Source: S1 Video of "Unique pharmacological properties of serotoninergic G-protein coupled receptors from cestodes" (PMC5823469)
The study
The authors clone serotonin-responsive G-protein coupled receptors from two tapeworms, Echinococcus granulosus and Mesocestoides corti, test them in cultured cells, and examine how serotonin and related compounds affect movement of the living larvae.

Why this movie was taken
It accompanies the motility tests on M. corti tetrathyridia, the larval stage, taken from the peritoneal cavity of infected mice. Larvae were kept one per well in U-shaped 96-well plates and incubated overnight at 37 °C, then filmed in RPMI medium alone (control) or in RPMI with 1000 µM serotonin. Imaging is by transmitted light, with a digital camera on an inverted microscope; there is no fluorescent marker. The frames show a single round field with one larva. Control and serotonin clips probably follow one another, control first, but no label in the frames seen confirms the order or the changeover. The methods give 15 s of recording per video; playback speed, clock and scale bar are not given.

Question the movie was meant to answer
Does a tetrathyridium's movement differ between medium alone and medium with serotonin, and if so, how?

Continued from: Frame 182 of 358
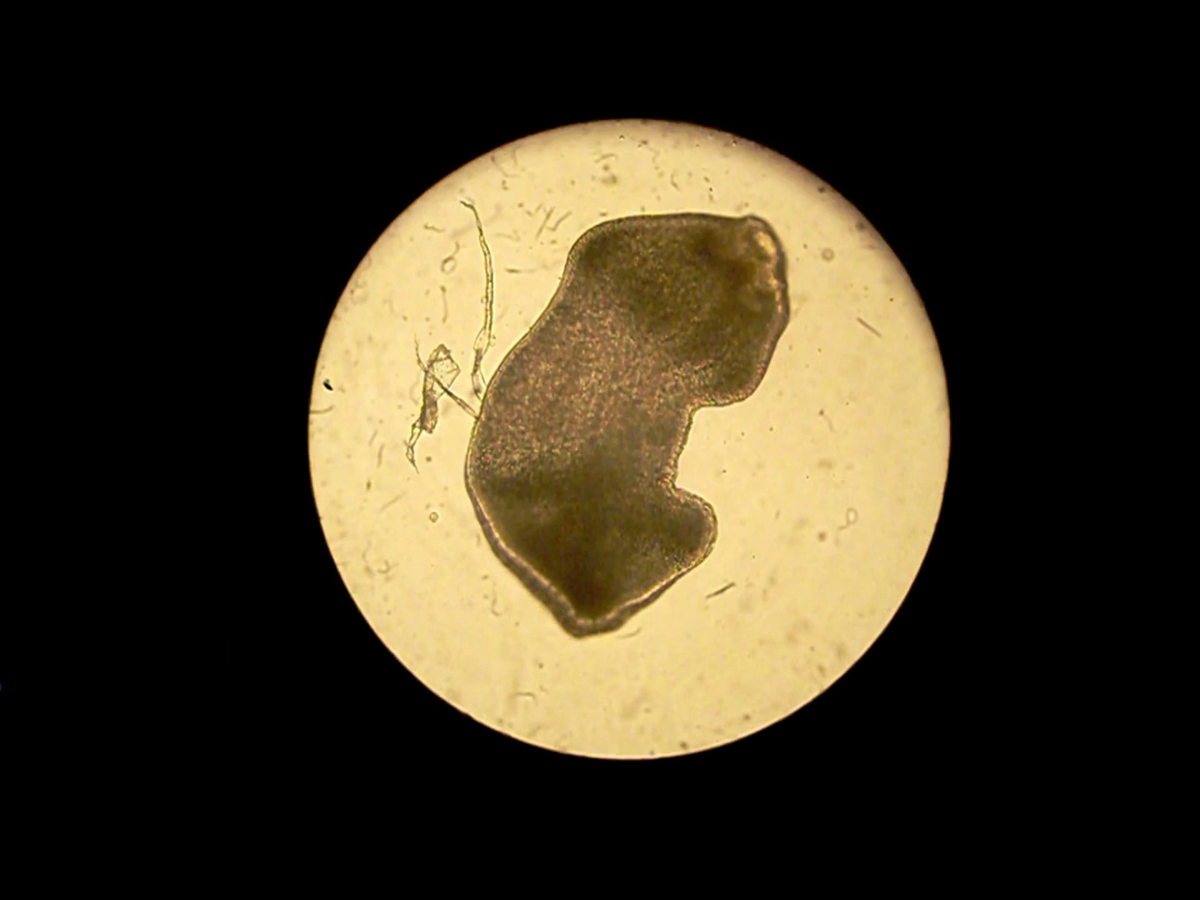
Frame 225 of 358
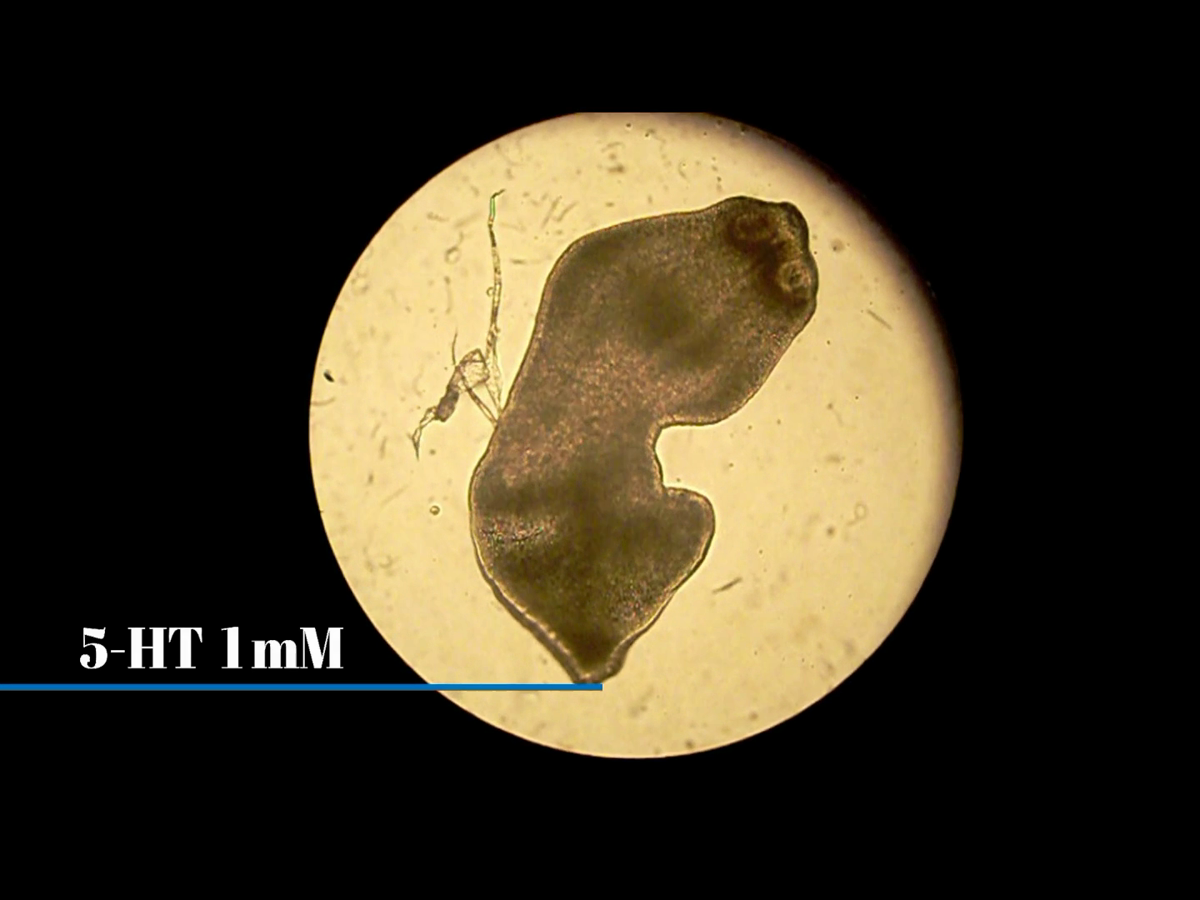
In serotonin, now confirmed by the label, the larva is elongating: its waist narrows by about a fifth while both ends push outward, reaching about 13% beyond its starting length. After a short pause the scolex end reaches out first and then nearly stops, while the tail pushes out faster and faster toward the end of the interval. Circular fibres at the waist are probably contracting while longitudinal fibres relax, so the constant tissue volume is squeezed toward both ends. The flank strand moves inward with the wall, supporting real narrowing, and a clearer patch opens in the posterior parenchyma, where tissue may be thinning or shifting.

Two ringed structures come into view at the broad end, strengthening my earlier guess that they are suckers and that this end is the anterior scolex. The scolex probably rolls or opens as it advances.

This change exceeds anything seen in the control, in far fewer frames, if playback speeds match. It fits serotonin-stimulated motility through receptors on nerve or muscle, but exposure began off camera and one extension is not yet a rhythm.

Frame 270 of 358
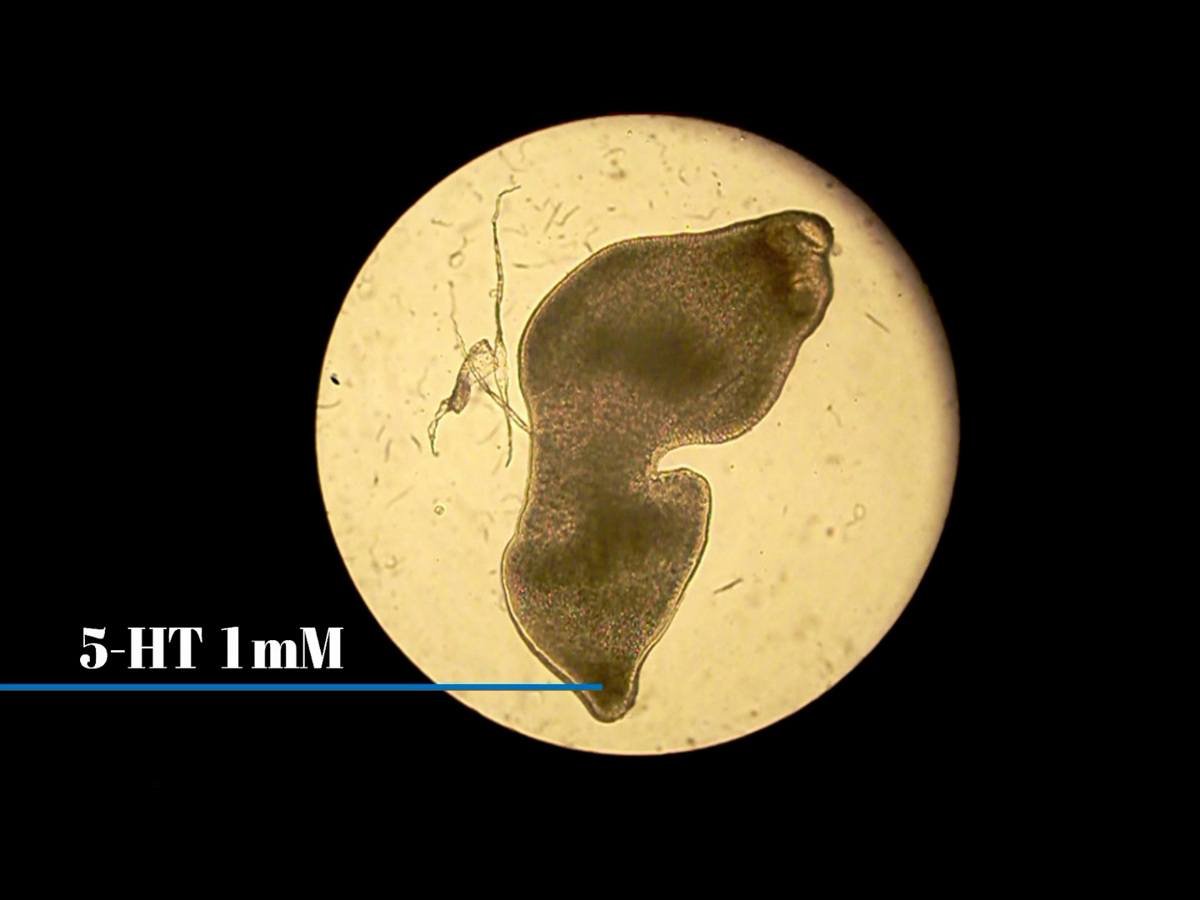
In serotonin, the larva keeps reshaping without pause: circular narrowing now extends from the waist into the posterior half, while the anterior half swells. The waist narrows by roughly a fifth, and the bulge on the outer flank behind it shifts toward the tail. The posterior becomes slimmer and pushes its tip out, slowing late in the interval. This resembles a constriction spreading backward, probably by successive recruitment of circular fibres, though one pass does not prove a peristaltic rhythm.

Tissue squeezed from the waist probably fills the anterior half, whose outer flank rounds out and whose inner margin moves backward, narrowing the notch. The clearer posterior patch fades, so it was a transient thin spot. The scolex turns its suckers from face-on to nearly in profile and draws out into a blunt snout, perhaps a probing movement.

Overall length gains only a few percent, so this is mostly redistribution rather than continued fast elongation. Coordinated changes along the whole body still exceed the control's local adjustments.

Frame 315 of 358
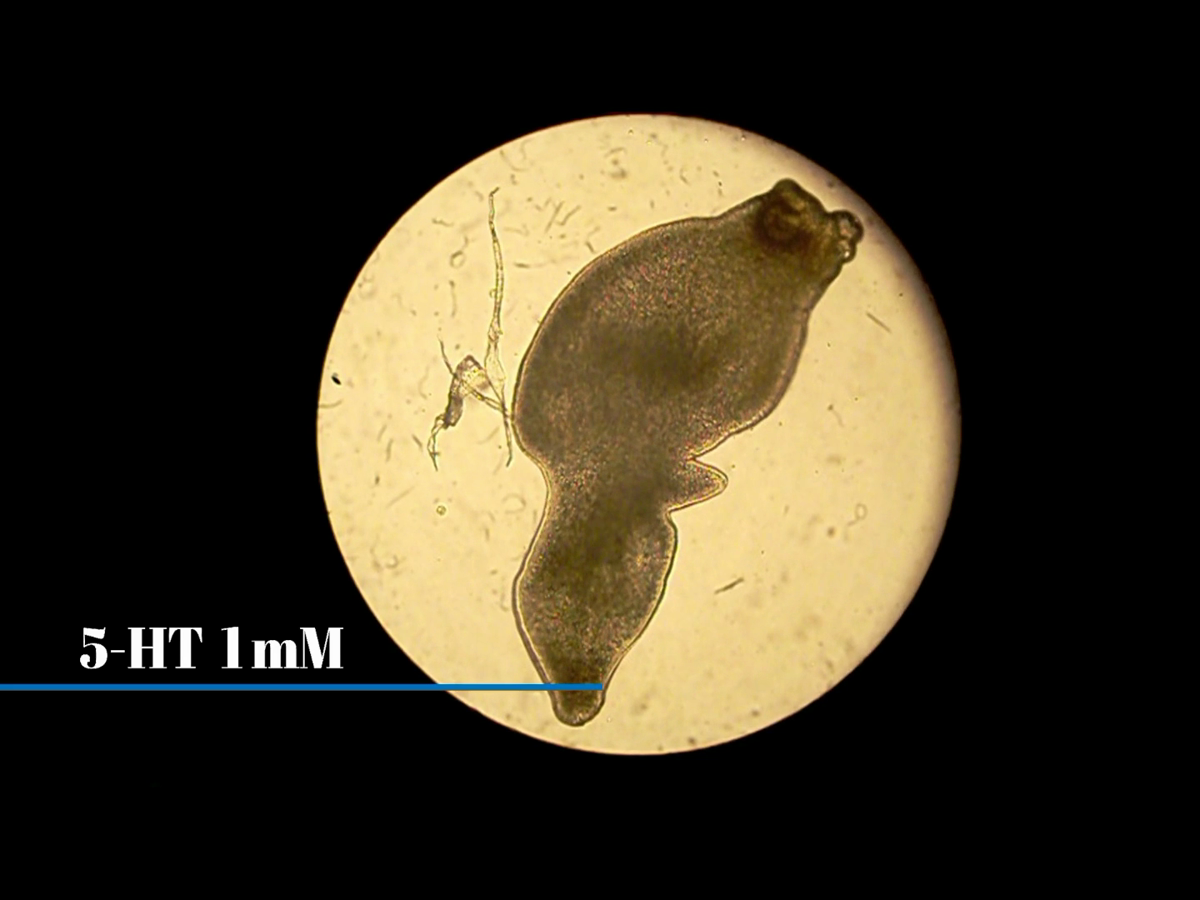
In serotonin, the larva squeezes tissue out of its posterior half into the anterior half, now with independent scolex movement. The posterior body narrows by about a quarter, while the anterior swelling spreads back along the outer flank, pushing the loose strand aside. The waist becomes sharper on that flank but does not move tailward, weakening my earlier idea of a backward-travelling constriction. Sustained circular contraction of the posterior half, with relaxation in front, now fits better. Overall length rises by roughly 8%, mostly from the scolex reaching forward.

The shoulder behind the notch is pinched into a pointed fold as a second indentation forms behind it. Body wall is probably being gathered between two local contractions; this is too quick for growth.

The scolex pushes forward and rolls its suckers to the outer corners, with a recess deepening between them; one side then tightens into a small lobed knob. The suckers' own muscles probably drive this searching or gripping movement, although nothing is seen being grasped.

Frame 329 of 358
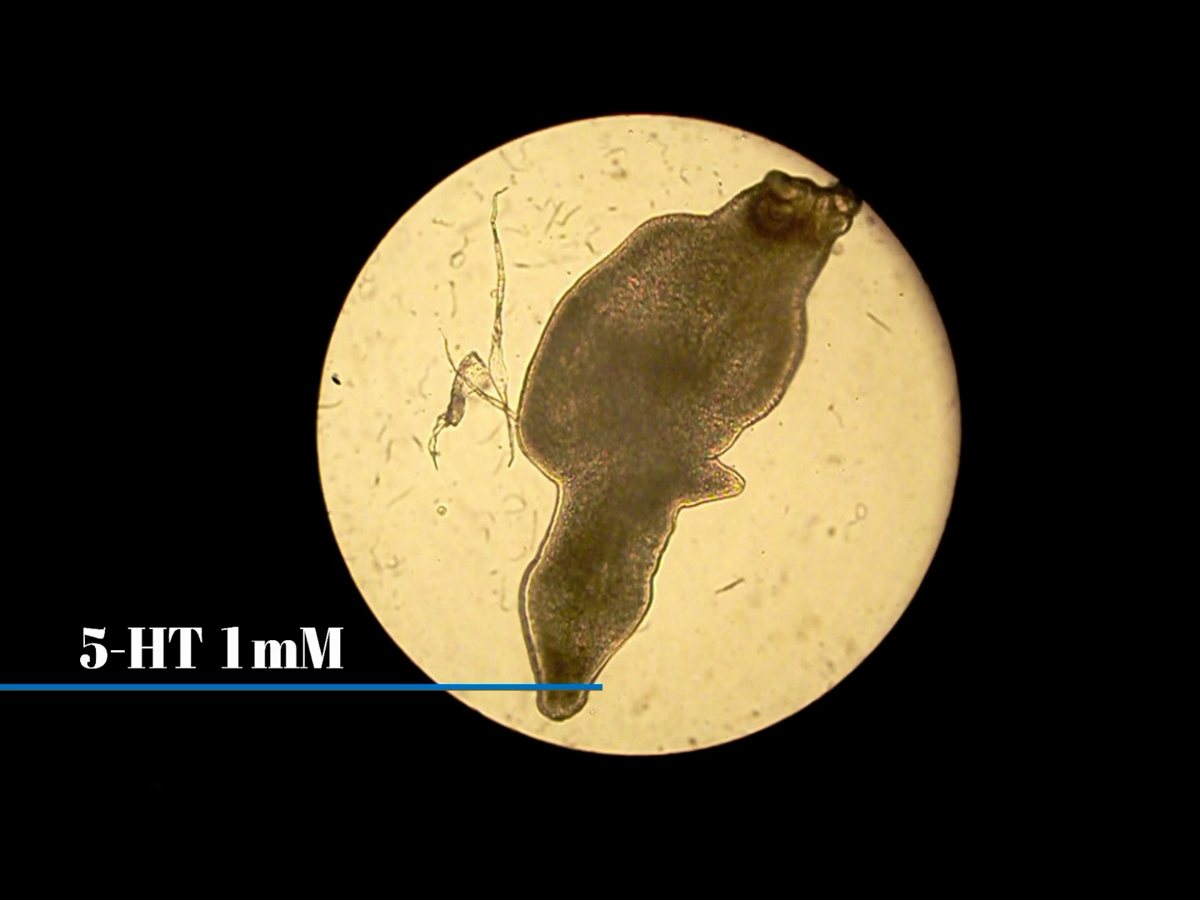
In serotonin, the larva keeps tightening its posterior half, but now bends at the waist rather than gaining much length. The posterior body narrows by roughly another sixth, its inner bulge flattens into a finely wrinkled wall, and the tail draws into a slim tip. The waist keeps about the same width and shifts toward the notched flank while the tail swings the opposite way. Longitudinal fibres on the outer flank are probably shortening more, on top of sustained circular tone. The pointed fold travels with the waist and sharpens, while the indentation behind it smooths out.

The anterior half does not widen and its outer wall draws in slightly, the strand following. Forward displacement of tissue has thus slowed or goes into thickness, which this view cannot show. A neck now pinches in behind the scolex, probably by local circular contraction.

The scolex then quickly flares: the recess between its suckers fills and one corner reaches the field's edge, so its full extension is cut off. Its muscles still act separately from the slower trunk.

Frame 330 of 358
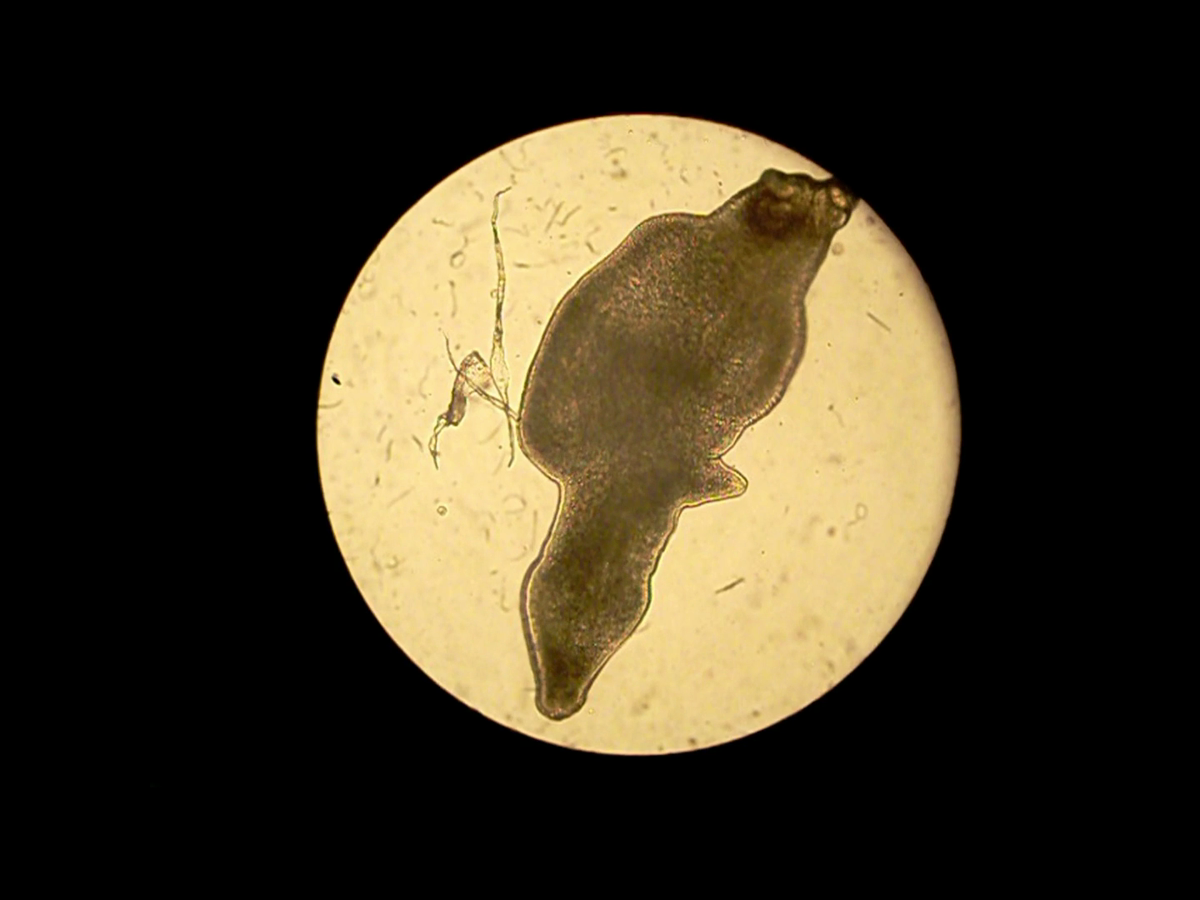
The serotonin-treated larva is still tightening its posterior half over this single-frame step, while the narrow waist, pointed fold, swollen anterior half and flared scolex all persist. The front part of the posterior body loses about 3% of its width, and the outer wall of the waist edges a hair farther toward the notched flank. Both continue the narrowing and bending already under way, so the circular contraction, and probably the one-sided longitudinal contraction, are in progress and not merely holding tone. The fold and the scolex corner at the field's edge change too little to call separate movements.

The serotonin label has gone, but the larva, its posture and the strand beside it match the previous frame, so this is almost certainly the same recording. The label's loss does not mean that serotonin was washed out, and nothing here suggests that the motor activity is ending.

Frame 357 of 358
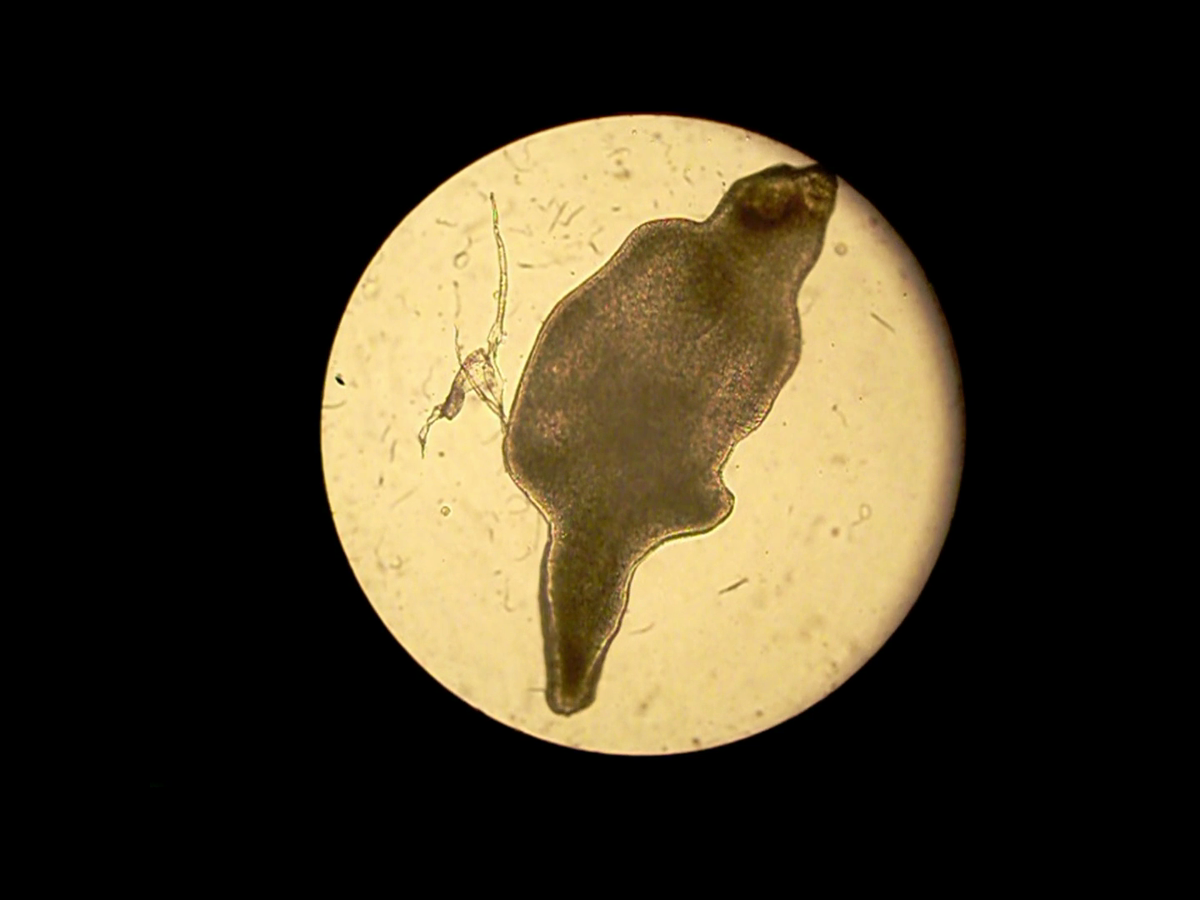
In serotonin, the larva wrings its posterior half into a slim, nearly straight tail, which loses about a third of its width at the former bulge. The front of this region narrows first, then the inner bulge flattens, so circular contraction probably spreads tailward. Overall length hardly changes. Displaced tissue instead seems to enter the shoulder, where the pointed fold broadens at its base and becomes a blunt lobe. The fold was therefore gathered body wall that could refill, and forward displacement has resumed.

The boundary between swollen trunk and slim tail also moves backward, partly reviving the travelling constriction I had set aside. The anterior trunk leans toward its outer flank, and the scolex swings the same way without clearly drawing back. Its flare softens as the knobbed corner smooths out, though its edge remains cut off.

Across the two clips, strong whole-body reshaping in serotonin contrasts with the control's weak, local adjustments. This fits stimulated motility, but no regular rhythm is established, and the movie cannot identify the receptors or whether they act on nerve or muscle.

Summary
A tetrathyridium has no skeleton. Circular muscle narrows its body, longitudinal muscle shortens or bends it, and nearly constant volume makes tissue squeezed from one region swell or extend another. In medium alone (frames 1–179), the larva stayed compact, bent and scalloped. Its blunt end bent slowly and steadily inward, its narrow end drew in slightly by frame 136, its middle edged outward and then partly back, and its two lobes persisted. The distance between its ends fell by only about 6%, and no wave crossed the body.

The recording cut to the serotonin clip by frame 182, showing a broader, smoother, more translucent larva, perhaps a different one. By frame 225 its waist had narrowed by about a fifth and both ends had extended. By frame 315 it had lengthened end to end by nearly 30%, partly by straightening, tissue had filled the anterior half, and the scolex was moving its suckers separately from the trunk. By frame 357 the posterior half had become a slim tail and a pointed fold beside the waist had refilled as a blunt lobe. Without a clock, times are frame numbers.

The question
The movie answers partly. Movement differs clearly between the clips: weak, local adjustments in the control (frames 1–179; compare 1 and 136) against elongation, strong posterior narrowing, tissue displacement and scolex activity in serotonin (182–357; compare 182, 315 and 357). The serotonin larva changed much more in about as many frames, which fits stimulated motility and agrees with earlier reports that serotonin stimulates the motility of this larva (reviewed in PMC8394519).

Whether serotonin caused the difference here is less certain. Each condition has one clip, the larvae may be different individuals, exposure began off camera, and equal playback speed is assumed, although both clips repeat every third frame and so were probably converted alike. The clip is too short to establish a contraction rhythm, and nothing here identifies the receptors or separates action on nerve from action on muscle.

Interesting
1. The serotonin larva is smooth and translucent from its first frame and covers roughly one and a half times the area of the dark, scalloped control. Serotonin may lower resting tone, letting the body spread thinner. Confidence is low, because individual size or illumination could explain it. Filming the same larvae before and after serotonin under fixed illumination would test this.

2. The posterior narrows steadily while the anterior swells and the scolex moves separately. Trunk and scolex may have separate motor control, or differ in serotonin sensitivity. The regional difference is clear, its cause speculative. Receptor and serotonin-nerve staining, plus filming of isolated scolex and trunk pieces, could distinguish these.

3. The control's two lobes barely change, whereas the serotonin larva's fold sharpens and then refills. The fold is almost certainly gathered body wall. The lobes could be held contractions, scolex anatomy or a dividing region. *M. corti* larvae multiply by longitudinal fission that begins between the suckers (PMC2917415), so division would fit only if the lobes belong to the scolex, and no suckers are visible there. I am unsure. Muscle relaxants, histology and longer filming would help.

